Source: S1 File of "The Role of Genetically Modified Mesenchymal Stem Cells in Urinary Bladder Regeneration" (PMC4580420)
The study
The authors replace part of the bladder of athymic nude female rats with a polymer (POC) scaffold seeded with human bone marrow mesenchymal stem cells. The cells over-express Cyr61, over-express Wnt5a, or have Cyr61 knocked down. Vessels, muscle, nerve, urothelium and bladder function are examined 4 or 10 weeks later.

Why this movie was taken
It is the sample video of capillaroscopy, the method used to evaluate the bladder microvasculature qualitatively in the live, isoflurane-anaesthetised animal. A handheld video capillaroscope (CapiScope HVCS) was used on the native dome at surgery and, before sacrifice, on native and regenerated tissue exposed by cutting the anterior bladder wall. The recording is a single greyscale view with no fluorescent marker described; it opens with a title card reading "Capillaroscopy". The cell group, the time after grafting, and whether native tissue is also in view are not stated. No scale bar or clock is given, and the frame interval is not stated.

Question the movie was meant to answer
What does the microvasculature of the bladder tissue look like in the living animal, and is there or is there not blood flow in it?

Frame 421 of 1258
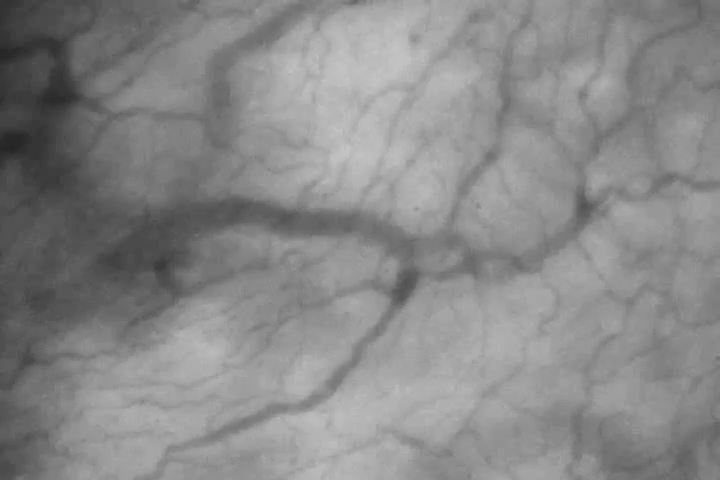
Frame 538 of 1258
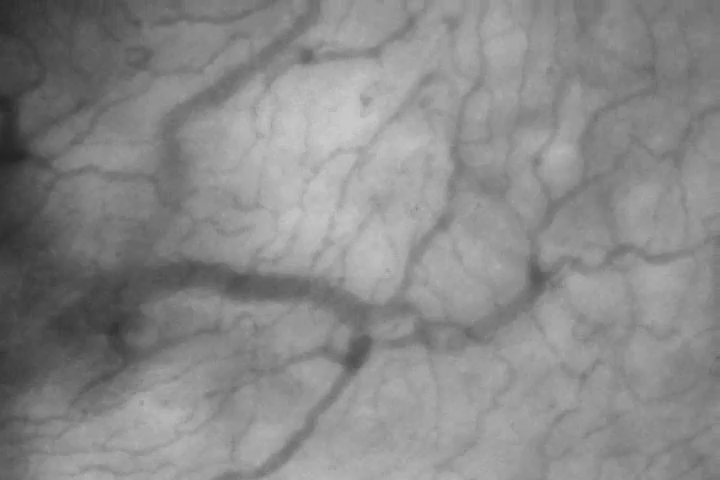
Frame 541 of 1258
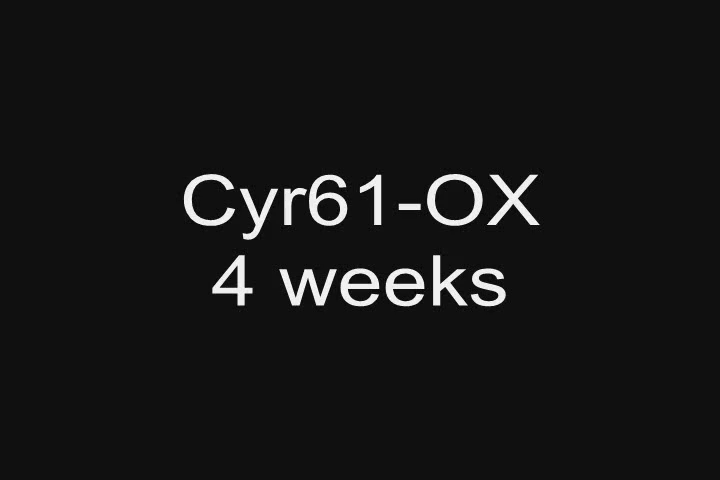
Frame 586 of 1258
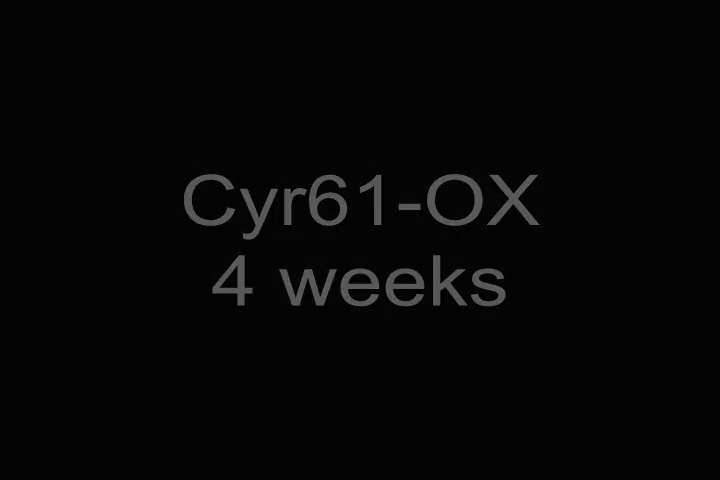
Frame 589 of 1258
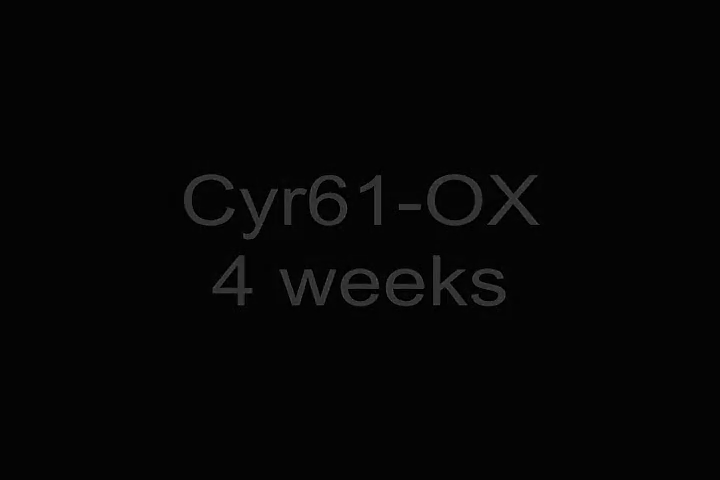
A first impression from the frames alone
Coiled tufts and hairpin-like loops set in poorly vascularised tissue. As recorded in the notes, the capillaries form dense coiled tufts and hairpins on pale tissue. The four-week knockdown wall instead carries a flat polygonal mesh. Strong local angiogenic signalling is known elsewhere to give glomerulus-like tufts, so matrix-held Cyr61 around surviving human cells might produce patchy coils (inference). Capillaries folded up in slack mucosa could look the same. The background mentions no such form.

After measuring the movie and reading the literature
Coiled vessel tufts in one Cyr61-boosted bladder view
In the single four-week view of a rat bladder graft carrying cells that over-make the vessel-growth protein Cyr61, small vessels form looped, coiled clumps separated by pale gaps, but the paper already calls these vessels disorganised and very tortuous, and ordinary mucosal folding could give the same look.

The cause of these coils cannot be tested here: no stretching, no stain, no second animal, no plain stem-cell or unseeded clip. What can be said is what is seen.

The observation is real, in 1 of 7 clips. Under the card "Cyr61-OX 4 weeks" the bladder wall shows a wide kinked trunk, compact knots beside it, an elongated tuft of looping capillaries, and thin parallel hairpins, with broad pale areas between. The structures hold their shape through 48 of 48 kept frames (tuft correlation at least 0.90, no repeated frames). The four-week knockdown field is a mesh of polygons. The ten-week Cyr61 field lacks tufts.

The contrast is weaker than the first reader's words. The over-expressing field is not poorly vascularised overall: vessel length per area equals the knockdown field (20.5 vs 20.2 per 1000 px), although its gaps are wider (95th percentile 56 vs 39 px). A ten-week Wnt5a field has nearly the same gaps (54 px), clumps more, and shows its own tight loops along a fold-like mound. A coil index that works on synthetic vessels did not separate the two four-week Cyr61 fields. The coil form therefore rests on the eye, at unknown site and scale.

The paper itself says that Cyr61 over-expression gave "unorganized, highly tortuous vessels" like those of tumours, with leak and hematomas. Disorder is thus already printed; only the tuft and hairpin form is left. The local-signal idea has precedents: matrix-bound VEGF above a threshold yields angioma-like vessels, and glomeruloid bodies occur in tumours. But nothing here marks human cells or Cyr61, the group's histology shows round dilated vessels, and CCN1 genetics point both ways.

Folding is at least as good. The bladder was cut open before imaging. In toad bladder casts capillaries straighten on filling and coil into domes on contraction. Source histology shows corrugated urothelium near the border in this group and a flat regenerated surface in the knockdown, though plain stem-cell walls fold too. Against folding, ridged native wall lacks such coils. The depth cue is inconclusive: the vessel beneath the tuft is soft on one side and sharp on the other. Distances changed by only a few per cent, so the wall was never usefully stretched.

My best guess, near even odds, is a mixture: immature tortuous neovessels displayed as loops by folded mucosa. Ordinary wound-edge loops remain open. A Cyr61-specific glomeruloid response is possible but untested.

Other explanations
1. Cyr61-driven glomeruloid-like angiogenesis around surviving human cells (about 15%). For: the label; the paper's 250 vs 109 vessels/mm2 and tumour-like tortuosity in Cyr61OX; hyperactive sprouting in tumours of CCN1 transgenic mice (abstract). Against: 1 field; absent in the OX 10 wk field; no stain of any kind; Fig 2C OX 4 wk shows round dilated vessels, no evident glomeruloid bodies; the coil index overlaps the knockdown. 2. Purely passive coiling of normal capillaries in slack mucosa (about 20%). For: toad casts; bladder cut open before imaging. Against: no coils in the native, KD or OX 10 wk fields, though their slackness is unknown. Untested: distances between tuft landmarks stayed within about 2.5% of their median (tuft length 268.5 px, range 264.8-270.9) and tuft to surroundings within about 4%. 3. Generic granulation-type loops at a wound or suture edge, unrelated to Cyr61 (about 20%). No unseeded or plain-MSC capillaroscopy clip exists to exclude it. Repeated frames and compression noise: excluded for this clip.

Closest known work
Nearest: PMC4580420 (source, opened): same group and method; reports highly tortuous, unorganised, leaky vessels in Cyr61OX. Left as new: only the form (coiled tufts and hairpins with vessel-poor gaps), in 1 field. PMC7898512 (opened): toad bladder casts, capillaries coil and form domes when contracted; same look by folding, other species. PMC4756385 (opened): matrix-bound VEGF above a local threshold gives angioma-like bulbous vessels in muscle; same local-dose idea, other factor and form. PMC8534221 (opened): glomeruloid bodies and vessel loops in glioblastoma; similar form, tumour histology. PMC8692907 (opened): VEGF-A mouse skin has many tortuous, curly microvessels in live imaging; other factor and tissue. PMC5431199 (opened): CCN1 in retinal neovascular tufts; extensive after endothelial CCN1 loss, reduced after pericyte loss, so direction is not simple. PMC6726423 (opened): CCN1 drives tip cells and sprouting. PMC12015299 (opened, keyword check): CYR61 delivery, no match for tortuous, leaky or glomeruloid. PMC7840904 (opened): later bladder grafts of this kind, histological vessel counts. PMC11737526: search listing only.

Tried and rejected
Segment-wise tortuosity: thresholds too loose, the textured Wnt5a clip filled with false vessels, 1.03-1.08 for all clips; rejected. Density CV: W10 0.98 and KD10 0.83 exceed OX4 0.81, so clumping is not unique. Detour index: works on synthetic controls, overlaps between OX4 and KD4. Enclosed-hole size: 201 px in OX4 vs 2018 in KD4, but 188-213 in three other clips, so not specific. Temporal variance as a flow test: tuft vessel 0.0109 vs background 0.0072, but the signal follows vessel edges (residual motion); flow in the tufts is not claimed. Depth by edge sharpness: 1 side soft, 1 side sharp, inconclusive. Stretch test: no useful strain occurred.

